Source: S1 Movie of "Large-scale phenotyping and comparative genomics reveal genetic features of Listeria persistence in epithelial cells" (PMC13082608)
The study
The authors infect a human placental epithelial cell line (JEG-3) with many Listeria monocytogenes strains, compare how they behave inside the cells over up to three days, and look for bacterial genes behind differences between strains.

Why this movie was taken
It is the reference-strain recording for a live-imaging comparison with a mutant made in the same background (S2 Movie). The bacteria are EGDe-∆inlA, which lacks the invasion protein InlA, and express RFP. The text says the JEG-3 cells stably express Lifeact-GFP, which labels F-actin. The display colours are not explained: rods appear green and the cell signal red, so the colours are probably swapped (green bacteria, red F-actin, as in the paper's fixed-cell images). Single panel; seven Z-planes spanning 7 µm, one image every 25 s, printed clock 00:00 to 22:05 (min:s). Time after infection is not stated. The printed scale bar is 10 µm; the caption says 20 µm.

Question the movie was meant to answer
How do the bacteria behave inside the cells over time, and how is host actin arranged around them?

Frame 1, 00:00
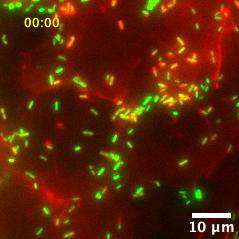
The system is a layer of human placental JEG-3 cells heavily colonised by *Listeria*. JEG-3 cells carry both entry receptors, E-cadherin for InlA and Met for InlB (PMC6365677), so without InlA the bacteria probably entered mainly through InlB and Met. From other work, *Listeria* then breaks its entry vacuole with listeriolysin O and multiplies in the cytosol, where its surface protein ActA recruits Arp2/3. Actin first polymerises as a cloud around the bacterium, then as a polar comet tail that pushes it through the cell and into neighbours. Late in infection, JEG-3 cells can instead hold bacteria that have stopped polymerising actin and become enclosed in vacuoles (PMC5708623). The movie can test which rods are propelled and which are stationary, and so provides a baseline for the mutant.

Infection is already well advanced: more than a hundred rods are scattered singly or crowd into clusters, some end to end or in V-shaped pairs that suggest recent division. Their actin state is mixed. In the densest group many rods coincide with strong Lifeact signal, a few with it concentrated near one end, whereas many others carry little. Channel bleed-through does not explain this, because the brightest rods tend to carry the least Lifeact; overlap in collapsed Z-planes remains possible. Beside the actin-rich group, host F-actin also forms a curved streak about 14 µm long. It could be cortical actin at a cell border or a comet tail whose bacterium I cannot resolve, and only movement can tell these apart.

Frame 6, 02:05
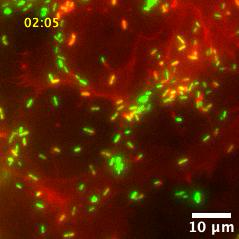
Actin-based motility is active here, but in only a minority of the bacteria. The fastest case is at 00:50, when a curved Lifeact streak, bright over about 12 µm, appears along the lower border of the cell layer. A rod lies just ahead of its tip, and neither was there 25 s earlier. By 01:15 the rod is probably about 5 µm further along the same line (roughly 0.2 µm/s), while most of the streak has faded; it then stops in an actin-rich patch. This fits a comet tail pushed by a bacterium that stalled. A shorter streak also leads away from the central cluster at 00:25, and at 00:50 a rod with Lifeact at its rear pole sits beyond its end, though I cannot trace the rod along it.

Other movers are slower. One member of a pair advances about 5 µm, averaging roughly 0.04 µm/s, with faint actin behind it, and another pulls away from the dense group with a short tail. Such rods presumably concentrate ActA and Arp2/3 activity at one pole.

Strongly actin-associated rods, including the V-shaped pair, barely move, so actin on a bacterium does not mean propulsion; its ActA may be too evenly distributed. Conversely, bright rods with little actin gather and jostle without tails, probably passively, and some may be extracellular.

The long streak beside the actin-rich group is lost within about 50 s, too fast for a stable cell border, which favours a comet tail.

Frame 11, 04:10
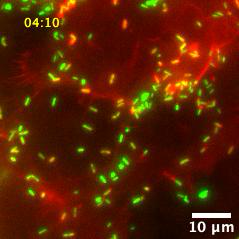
One bacterium now gives a clear case of ActA-type propulsion. It leaves the lower end of the central cluster ahead of a Lifeact-labelled comet tail and travels about 12 µm in the next 50 s (roughly 0.24 µm/s), then slows to about 0.06 µm/s. Its tail shortens as it slows, as expected if older filaments disassemble at a steady rate while growth at the rear pole falls. Resistance near the cell edge may be slowing it, but I see no collision.

The bacterium that had left its pair keeps going too. It covers another 7 µm or so at about 0.06 µm/s, always ahead of a thin, faint tail, so steady propulsion can run on little visible actin.

A further streak arcs in toward the dense group, its front advancing about 8 µm in 25 s. Such an advancing front favours a comet tail over a ruffle. It runs through the same region as the streak lost earlier, although its leading rod is unresolved.

The bright, actin-poor clump loosens into a line of rods without tails, so passive drift, possibly extracellular, is likelier than actin propulsion. Several actin-coated rods still hold their positions.

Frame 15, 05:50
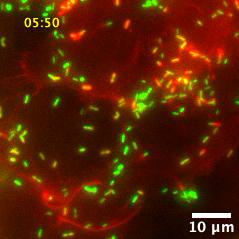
The host cell's actin machinery now builds its most extensive comet-like structure so far, probably driven by one fast ActA-positive bacterium. Lifeact signal brightens beside a pair of rods near the lower cell border at about 05:00. It then extends as a curved streak whose front covers about 12 µm in each of the next two intervals, roughly 0.5 µm/s and twice the earlier clear case. The arc reaches about 25 µm and fades toward its origin, as expected if older filaments disassemble while new ones assemble at the front. A faint rod lies about 3 µm beyond the tip at 05:25, where none was before, and another faint rod lies a similar distance beyond the new tip at 05:50. These may be one leading bacterium, imaged a few seconds after the actin, but I cannot prove they are the same rod.

A second arc, curling past a bright clump, appears within the last 25 s. It may be another comet tail or the same bacterium turning, but a membrane ruffle remains possible.

The earlier propelled rod slows further, to about 0.04 µm/s, and merges with the bright clump ahead as its tail shrinks; contact may be stalling it. Many actin-coated rods stay put, while the actin-poor line rearranges without tails.

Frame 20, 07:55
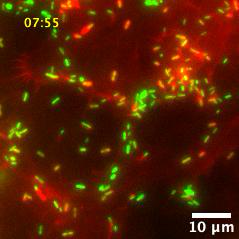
A bacterium probably ends its long run here, and the host cell dismantles the track behind it. The roughly 25 µm arc has mostly faded by 06:15, but its front has gone on about 7 µm toward the neighbouring cell border (roughly 0.3 µm/s), and a rod not seen there before lies at its tip. The rod moves only 1–2 µm more by 07:05 while Lifeact gathers against it and the tail fades, so it has probably stalled. That a rod sits at the tip makes a comet tail much likelier than a ruffle.

A second streak hooks tightly around a pair of rods at 06:15, starting near where the other arc had reached, and is nearly gone by 06:40. One bacterium making both would need about 1 µm/s, so two are likelier. Fast filament turnover explains the brief tracks; in extracts, cofilin with coronin and AIP1 rapidly disassembles *Listeria* tails (PMC10638096).

The actin-poor clump tumbles, then splits by 07:30 into two parts that sit about 6 µm apart at 07:55, with no tail on either. Loosely held bacteria moving passively, probably extracellular or in a roomy compartment, fit best.

Near the lower edge, another rod has a short new tail by 06:40 and then creeps about 2.5 µm in 50 s, while many actin-coated rods remain stationary, so fast propulsion stays rare and brief.

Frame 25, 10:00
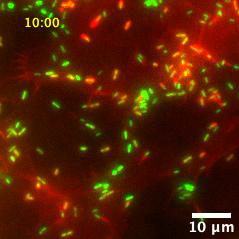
A bacterium probably uses ActA-driven actin assembly to cross from an actin-rich clump at the edge of view to the dense actin-rich group. A Lifeact streak about 17 µm long appears by 08:20. A rod absent from that spot before lies about 2 µm beyond its tip, in line with it. By 08:45 the rod has gone and the streak reaches the group, its front about 14 µm further on (roughly 0.55 µm/s), while the oldest part fades. This supports reading the earlier arcs as comet tails. The gap may reflect channels imaged seconds apart during fast travel.

The tail largely disperses by 09:10. New streaks then meet at the group's edge, and one leads outward to a rod at 10:00. This could be the same bacterium turning, but I cannot trace it.

Two dim rods probably leave the central cluster after 08:20 and come to rest close together some 8 µm away by 09:35. I see no tail on either, so thin, faint tails and passive movement are both possible.

The V-shaped pair stays within the actin-rich group during this passage. A heavily actin-coated pair separates only slowly, so abundant actin still does not ensure propulsion. Actin-poor rods regroup without tails.

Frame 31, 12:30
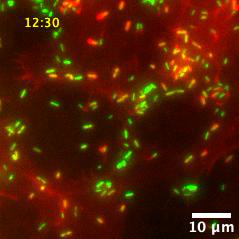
ActA-type propulsion now gives a traceable case with two bacteria together. The two rods that had come to rest beyond the central cluster barely creep until about 10:25, then travel some 7.5 µm away from it by 12:30 (about 0.06 µm/s). They are resolved as separate rods from 11:15 and draw together again by the end. A thin Lifeact tail trails behind them, clearest at 11:40 and 12:05 and faint by the end; I cannot tell whether one tail or two push them.

Other bacteria move more slowly on actin. One keeps a short rear tail and advances only about 2 µm, and a heavily capped one creeps similarly, so abundant actin can accompany weak thrust. Beside another rod that had stayed put with modest signal, Lifeact brightens within the last 25 s. This may be a local burst of Arp2/3-driven assembly, with no propulsion yet.

The dense actin-rich group behaves as a unit on a slower scale: it has tightened and shifted about 4 µm away from the dark, probably nuclear, area since the start. Flow of the host cytoplasm or many small actin pushes could carry it, and nothing here separates them.

The streaks that met at the group's edge are gone. The actin-poor bright pair turns repeatedly and ends against a neighbouring rod without tails, while a nearby clump opens into a ring, consistent with passive movement, perhaps within a loose compartment.

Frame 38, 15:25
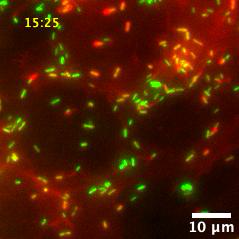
The actin burst seen at 12:30 was the start of propulsion. By 12:55 the rod has left that spot and Lifeact forms a streak about 5 µm long from it, with a rod about 2 µm beyond the tip. A rod keeps just ahead of the front as it turns past the nearby clump by 13:20 and curves away along the border of the dark area by 14:10. If these are one bacterium, it slows from about 0.24 to 0.1 µm/s, and its older tail vanishes within about 25–50 s. A bacterium can therefore switch from waiting to moving within one interval. Beads coated with ActA start moving when their actin shell ruptures on one side (PMC2738636), and something similar may happen here.

A second mover starts near the row of rods above that dark area: a faint streak at 14:35 becomes a compact tail by 15:00 with a rod at its front. The rod covers about 6 µm in that interval and only 1.4 µm in the next (0.24, then about 0.06 µm/s), nearly stalling as actin gathers behind it. Near the edge of view, an actin-coated rod is lost by 14:10. A streak runs from its place with a rod ahead, so it probably departed toward the actin-rich group.

The V-shaped pair stays with its group. The actin-poor pair pivots, and the ring becomes a line, perhaps disturbed by the arriving streak, although it was already rearranging passively.

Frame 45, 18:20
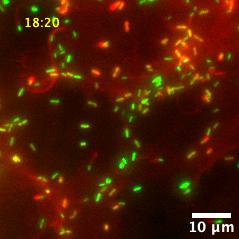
A bacterium now makes a looping run with a rod resolved at the front of its tail, strengthening the earlier reading of arcs as ActA-driven comet tails. Lifeact brightens beside the rods near the actin-rich group at 15:50. A thick tail about 4 µm long forms by 16:15, and a rod leads it at roughly 0.1 µm/s. By 17:30 it has turned back across the dark area, probably over or under the nucleus, at about 0.18 µm/s. By 17:55 it is lost among the rods along the border of that area. A brighter rod already waiting there moves about 3 µm toward the actin-rich group, so the two are easily confused. The tail dims several-fold while speed less than doubles, so spreading the polymer over more distance cannot be the whole reason; less assembly or a change of depth may contribute. The old arc stays in place while fading over about 50 s, as expected if the network is anchored and filaments disassemble behind the bacterium.

On the far side of the other dark area, a faster bacterium probably circles. An arc descends by 17:30, hooks round by 17:55 and climbs back by 18:20, each piece starting where the last ended and its front covering about 14 µm per interval (roughly 0.55 µm/s). At 17:30 and 18:20 a rod lies about 3 µm beyond the tip, a likely leader. Many other actin-coated rods, including the V-shaped pair, make no runs.

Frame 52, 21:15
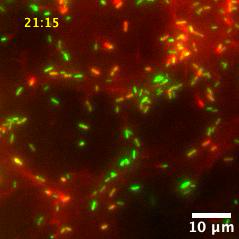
A bacterium whose path runs between the actin-rich group and the dark, probably nuclear, area now couples rod and tail clearly. By 20:25 a rod at the edge of that area leads a thick Lifeact tail about 3 µm long. It advances at about 0.06 µm/s, then about 0.1 µm/s as it turns by 21:15. Its dense, compact tail fits slow ActA-driven propulsion, with new filaments spread over little distance.

A faster streak enters the actin-rich group at 18:45 with a rod just beyond its tip. By 19:10 a rod lies about 7 µm further on at the new tip (roughly 0.27 µm/s). It stays there with strengthening Lifeact, so the bacterium probably stalled while actin kept assembling.

The bacterium circling beyond the other dark area probably completes more turns. A tight loop at 18:45, a second hook at 19:10 and a rising arc at 19:35 each begin where the previous piece ended, the front still covering 12–14 µm per interval, about 0.5 µm/s. A rod lies about 3 µm beyond the tip at 18:45 and again at 19:10. All of it has faded by 20:00, so the host clears even a repeatedly laid track within about 25–50 s.

The V-shaped pair makes no run but slowly opens and shifts with its group, and the actin-poor line moves without tails.

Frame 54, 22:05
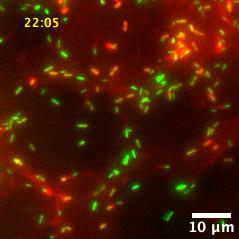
The bacterium beside the dark area probably keeps moving on ActA-driven actin assembly while the host dismantles the track behind it. A rod passes a near-stationary neighbour and travels 4–5 µm outward by 22:05 (roughly 0.1, then 0.07 µm/s). Its thick Lifeact tail stays behind, fading by 21:40 and gone by 22:05, while a thinner tail now reaches the rod. Because the two rods start side by side, which one moved is partly inferred.

Near the lower cell border, a rod separates from an actin-bearing neighbour by 1–2 µm in the last 25 s, with faint Lifeact between them, perhaps another start of propulsion. It had only recently drifted up to that neighbour, so passive movement is also possible. A short-tailed rod below the dark area creeps only about 0.5 µm as its tail fades.

A bright tailless rod tumbles in place, and another appears in the dark region outside the cells after only blurred signal there, consistent with passive, possibly extracellular bacteria drifting into focus.

The actin-rich group ends about 7 µm from where it started, further from the nuclear area, an average of only 0.005 µm/s. The V-shaped pair has gone with it by 4–5 µm, each rod turning by roughly 60–80°. Across these 22 minutes these rods were carried or crept but never ran, so actin coating alone did not predict propulsion.

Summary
*Listeria* in the JEG-3 cytosol can use host actin as an engine. From other work, ActA on the bacterial surface recruits Arp2/3, and a one-sided actin network becomes a comet tail that pushes the rod. At 00:00 the infection was already dense, with actin-rich and actin-poor rods side by side. Propulsion involved only a minority at any moment and came in bursts. A fast streak with a rod at its tip appeared at 00:50, a traceable run left the central cluster between 02:05 and 04:10, and long arcs, probably comet tails, formed by 05:50 and had mostly faded by 07:05. More runs with rods at or just ahead of the tail followed at 10:25–12:30, 12:55–14:10, 15:50–17:30, 17:30–19:35 and 20:25–22:05. Speeds ranged from about 0.04 to 0.55 µm/s using the printed bar; a 20 µm bar would double them, although the rods' apparent length of about 2 µm fits 10 µm better. Older tail segments usually faded within about a minute, so filaments turned over quickly behind the bacteria. Many actin-coated rods never ran, and the densest group of them crept about 7 µm as a unit over the movie. Actin-poor clumps tumbled and regrouped without tails.

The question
The movie answers this partly. It clearly shows mixed behaviour: a few bacteria run on comet tails, many actin-coated rods hold still or creep, and actin-poor rods jostle passively. Host actin forms coats or one-sided caps (00:00), short thick tails behind slow rods (20:25–21:15), and long curved streaks on fast paths (05:50, 17:30–19:35). The best evidence for propulsion is the run from the central cluster (02:30–04:10), the two rods at 10:25–12:30 and the loop at 15:50–17:30, where rods lead their tails. In the fast arcs a likely leader often lies 2–3 µm beyond the tip, but identity across 25 s gaps is inferred. The movie cannot show ActA, vacuoles or which rods are extracellular. It also cannot show how the mutant differs, or how behaviour changes over hours or days.

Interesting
1. Actin-rich rods that never run. The dense group moved only about 0.005 µm/s, and its V-shaped pair shifted 4–5 µm while each rod turned by roughly 60–80°. In HeLa cells only 22% of actin-associated *Listeria* were motile (PMC4534642). Here ActA may be too symmetrically distributed, or the group may be trapped, or carried by host cytoplasm. I am confident that they made no runs, not of the cause. Image tagged ActA with Lifeact and a marker of host cytoplasmic flow, and use FRAP to test whether the coat turns over.

2. Abrupt starts, and one bacterium that probably circled at a nearly constant 0.5 µm/s (17:30–19:35). Lifeact brightened beside a waiting rod at 12:30 and a streak ran by 12:55, so symmetry breaking may trigger runs. The looping tail also dimmed several-fold by 17:30 while its rod sped up less than twofold. Confidence is moderate, because leaders were tracked at 25 s steps. Image every 1–2 s and test partial Arp2/3 inhibition.

3. Actin-poor clumps that tumble and split (07:30–07:55) or rearrange (12:30). They could be extracellular, in roomy vacuoles, or cytosolic with little ActA. Confidence in passive movement is fairly high, in location low. Stain bacteria before permeabilisation, then label LAMP1 and ActA.

